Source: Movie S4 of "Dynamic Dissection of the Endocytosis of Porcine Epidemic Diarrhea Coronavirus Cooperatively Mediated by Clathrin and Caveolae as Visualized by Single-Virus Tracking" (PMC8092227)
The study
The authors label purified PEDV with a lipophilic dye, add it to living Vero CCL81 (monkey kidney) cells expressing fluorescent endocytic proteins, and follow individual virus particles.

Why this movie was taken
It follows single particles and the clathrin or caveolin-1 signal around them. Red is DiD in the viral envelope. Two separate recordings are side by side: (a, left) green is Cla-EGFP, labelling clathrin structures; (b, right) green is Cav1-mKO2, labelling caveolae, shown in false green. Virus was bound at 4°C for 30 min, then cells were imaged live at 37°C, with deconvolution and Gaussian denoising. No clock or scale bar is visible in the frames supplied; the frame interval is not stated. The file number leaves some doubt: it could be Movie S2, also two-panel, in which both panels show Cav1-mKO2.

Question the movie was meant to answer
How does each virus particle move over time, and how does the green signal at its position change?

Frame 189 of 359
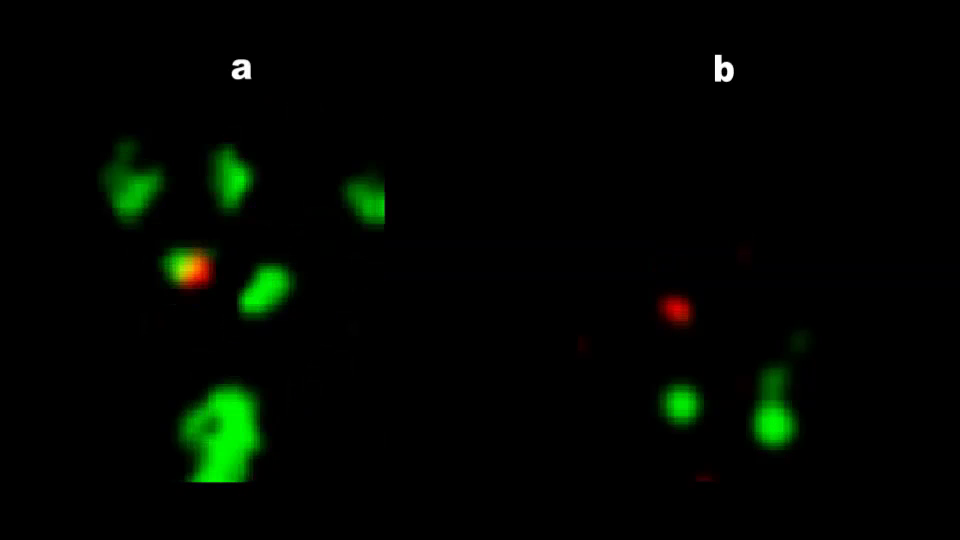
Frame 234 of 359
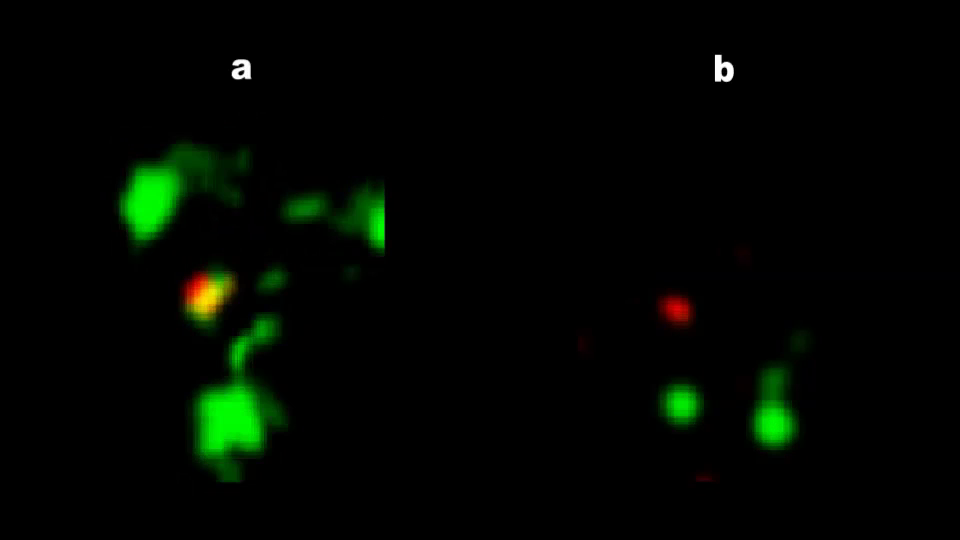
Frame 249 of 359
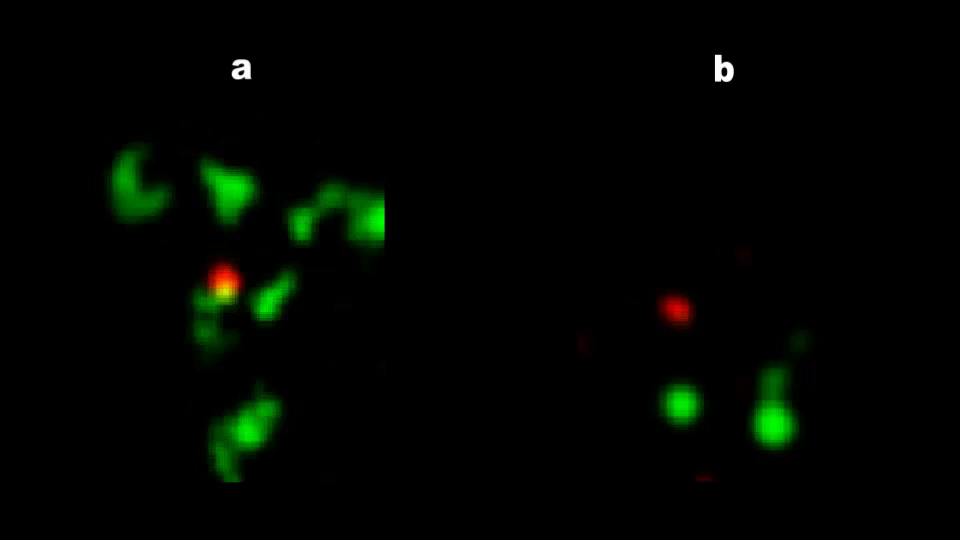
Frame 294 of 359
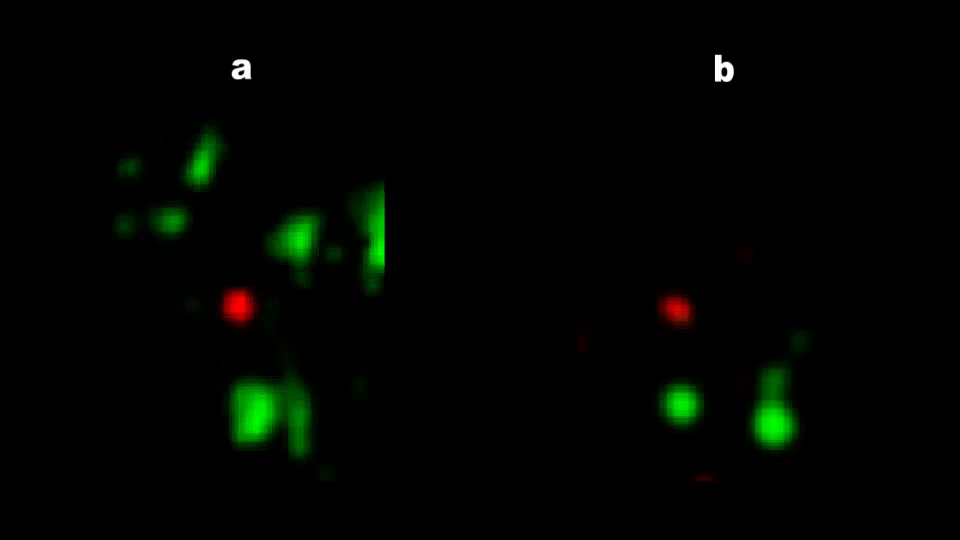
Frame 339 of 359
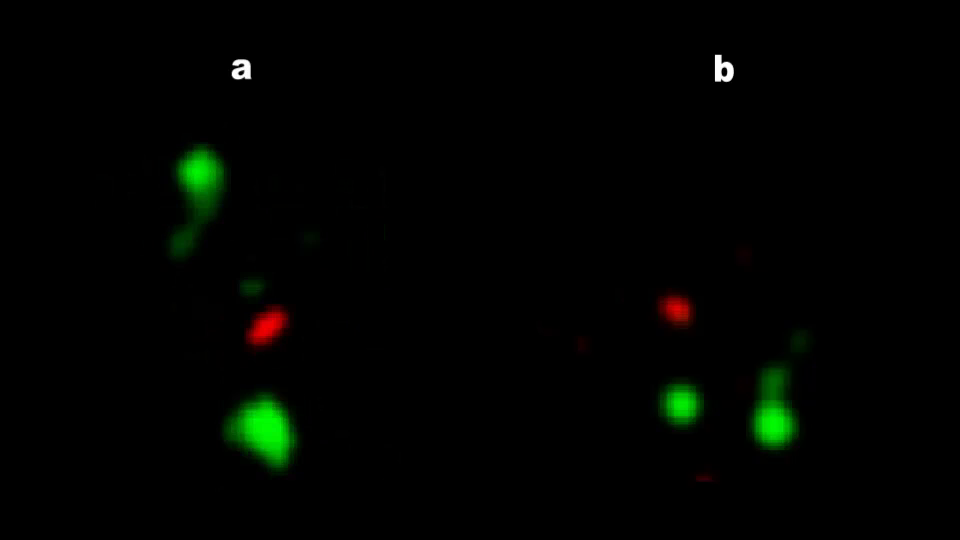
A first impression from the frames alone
The virion's clathrin partner seems to grow by joining the neighbouring structure, then breaks up around the virion. Seen: at frame 249 the neighbour is separate. At 256 it lies against the partner, and at 266 the two form one continuous two-lobed body with the virion on its rim. At 277 the partner is a large block and the neighbour only a small remnant. By 287 thin clathrin pieces flank a bare virion. Known: a single clathrin pit grows by adding coat from the cytosol and has a limited size. Inference: clathrin or clathrin-bearing membrane may have passed from neighbour to partner, as when endosomes or pit clusters coalesce. The virion would then be sitting on an existing compartment rather than inside its own coat. Coincident dimming of the neighbour and overlap in depth remain possible.

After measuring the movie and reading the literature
Neighbouring clathrin spot touches virus's clathrin, then both vanish
In one film of one coronavirus particle, its clathrin patch brightens while repeatedly touching and parting from the patch beside it and then both fade, but the brightness measurements do not show that one patch absorbed the other.

The claim is that the clathrin patch at a virus particle grew by absorbing the patch beside it, then broke up, so the particle sat on an existing compartment. This is one event, and the marker and depth tests that would settle the mechanism cannot be run on this film.

The pictures are real. The bodies are apart at frame 249, touch by 256-259, form a two-lobed body at 266, and leave thin pieces around a bare virion by 286. But the sampled stills made a flickering contact look like one merger: the neighbour is separate at 261, almost gone at 264, bridged at 266, small at 276 and a bright arm at 279. The tracker scored 7 joins or splits in 33 object-transitions there.

The first reader's own test was conservation of summed clathrin. It came out against transfer as the main source: the sum goes 331, 506, 564, 582, 226 over five successive intervals. The partner gained 185 units while the neighbour, only 94 at the start, gained 66. One partition showed partner and neighbour moving oppositely; two others did not, though with 13 images they cannot rule it out. The sum is steady over 259-279, so a small exchange remains possible.

Two controls went against my first reading. Joins and splits happen elsewhere (79 of 1701 object-transitions), but at this virion they are 20 of 133 where size-matching predicts only 6-8, so the pair is unusually interactive or unusually close. And similar joint loss occurred in only 5 of 109 control box pairs. Virion red also dips at 274-276 and 281-286, leaving room for focus motion. I therefore lower two separate, optically overlapping structures to about 60%, with one linked or two-lobed body at 20%, true transfer 10% and focus 10%.

In other films, joining and splitting at a virion was seen in one S1 panel (S1b, 31 of 352), not in S1a (0 of 37) or S1c (0 of 11); S1d, S3 and S5 were not testable.

The source paper already plots the rise and collapse as abortive clathrin endocytosis, and its kymograph shows two clathrin bands ending together. Left over is the neighbour's repeated contact and the joint fading, once, with no cause shown. Fragmenting of large clathrin bodies and merging of virus-bearing endosomes are each known. Whether this was a pit, plaque or endosome cannot be told. Interest beyond the published result is low.

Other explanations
(1) One two-lobed clathrin body (plaque- or endosome-like), or two physically linked ones: about 20%. For: recurring bridge, join excess beyond size-matched control (20 against 6-8), uncommon joint loss (5 of 109 control pairs). Against: the patch at the virion appears only after about frame 133 while the neighbour is there much earlier; Fig. 8B shows two separate bands. Untested: AP2, Rab5, depth.
(2) True coalescence or transfer of clathrin into the partner: about 10%. For: two-lobed body at 266; neighbour falls 70 while partner rises 128 between 249-256 and 259-269; steady sum 259-279; watershed anticorrelation. Against: sum rises at onset, neighbour is back at 271 and 279, anticorrelation not robust.
(3) Focus or stage motion as the main cause: about 10%. For: both bodies dim together; virion red also dips at 274-276 and 281-286 (62-109 thousand, against 159-231 thousand in 266-271 and 279), and the rest of the panel's green was falling before the loss (1347 to 929). Against: red recovers at 289-299 without the clathrin; rest of panel rises 929, 1028, 1372 as the pair is lost.
(4) Deconvolution, Gaussian filtering and display saturation shaping the bridge: likely contributes under every rival; not separable without raw data.

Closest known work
NEAREST, PMC8092227 (opened): the same event; clathrin growth and loss at the virion plotted as abortive CME, reported in 10 of 45 virions. Left over: the repeated contact with the neighbour and their joint fading, in one event and without a tested cause.
PMC9532848 (opened, passages): giant coated pits split into fragments as they internalize under raised tension, with actin bursts. Same: a large clathrin body fragments. Differs: no virus, no joining.
PMC5511353 (opened, passages): large flat clathrin lattices can disassemble into smaller structures; no virus.
PMC2731173 (opened, passages): pits and plaques distinguished; motile clathrin treated as endosomal and excluded; plaques essentially absent from BSC1 cells; no merging in the passages read.
PMC2592694 (opened, passages): dengue joins pre-existing pits or pits form at it; virus-bearing Rab5/Rab7 endosomes merge. Differs: clathrin-clathrin joining not in the passages read.
PMC4963122 (opened, passages): nothing relevant found.
PMC2667253 (search abstract only): VSV carriers hold more clathrin than usual.

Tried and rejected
Watershed anticorrelation was set aside because two other partitions did not reproduce it. My own argument that body size explains the join excess was tested and failed. My earlier argument that the neighbour lay against the virion at frames 81-126 without merging was dropped: the virion then had no clathrin patch to merge with. Bulk dimming of the panel as sole cause of the final loss is disfavoured, not excluded, since the rest rises as the pair falls. S3 and S5 were too crowded; parts of S1a, c and d are still frames.

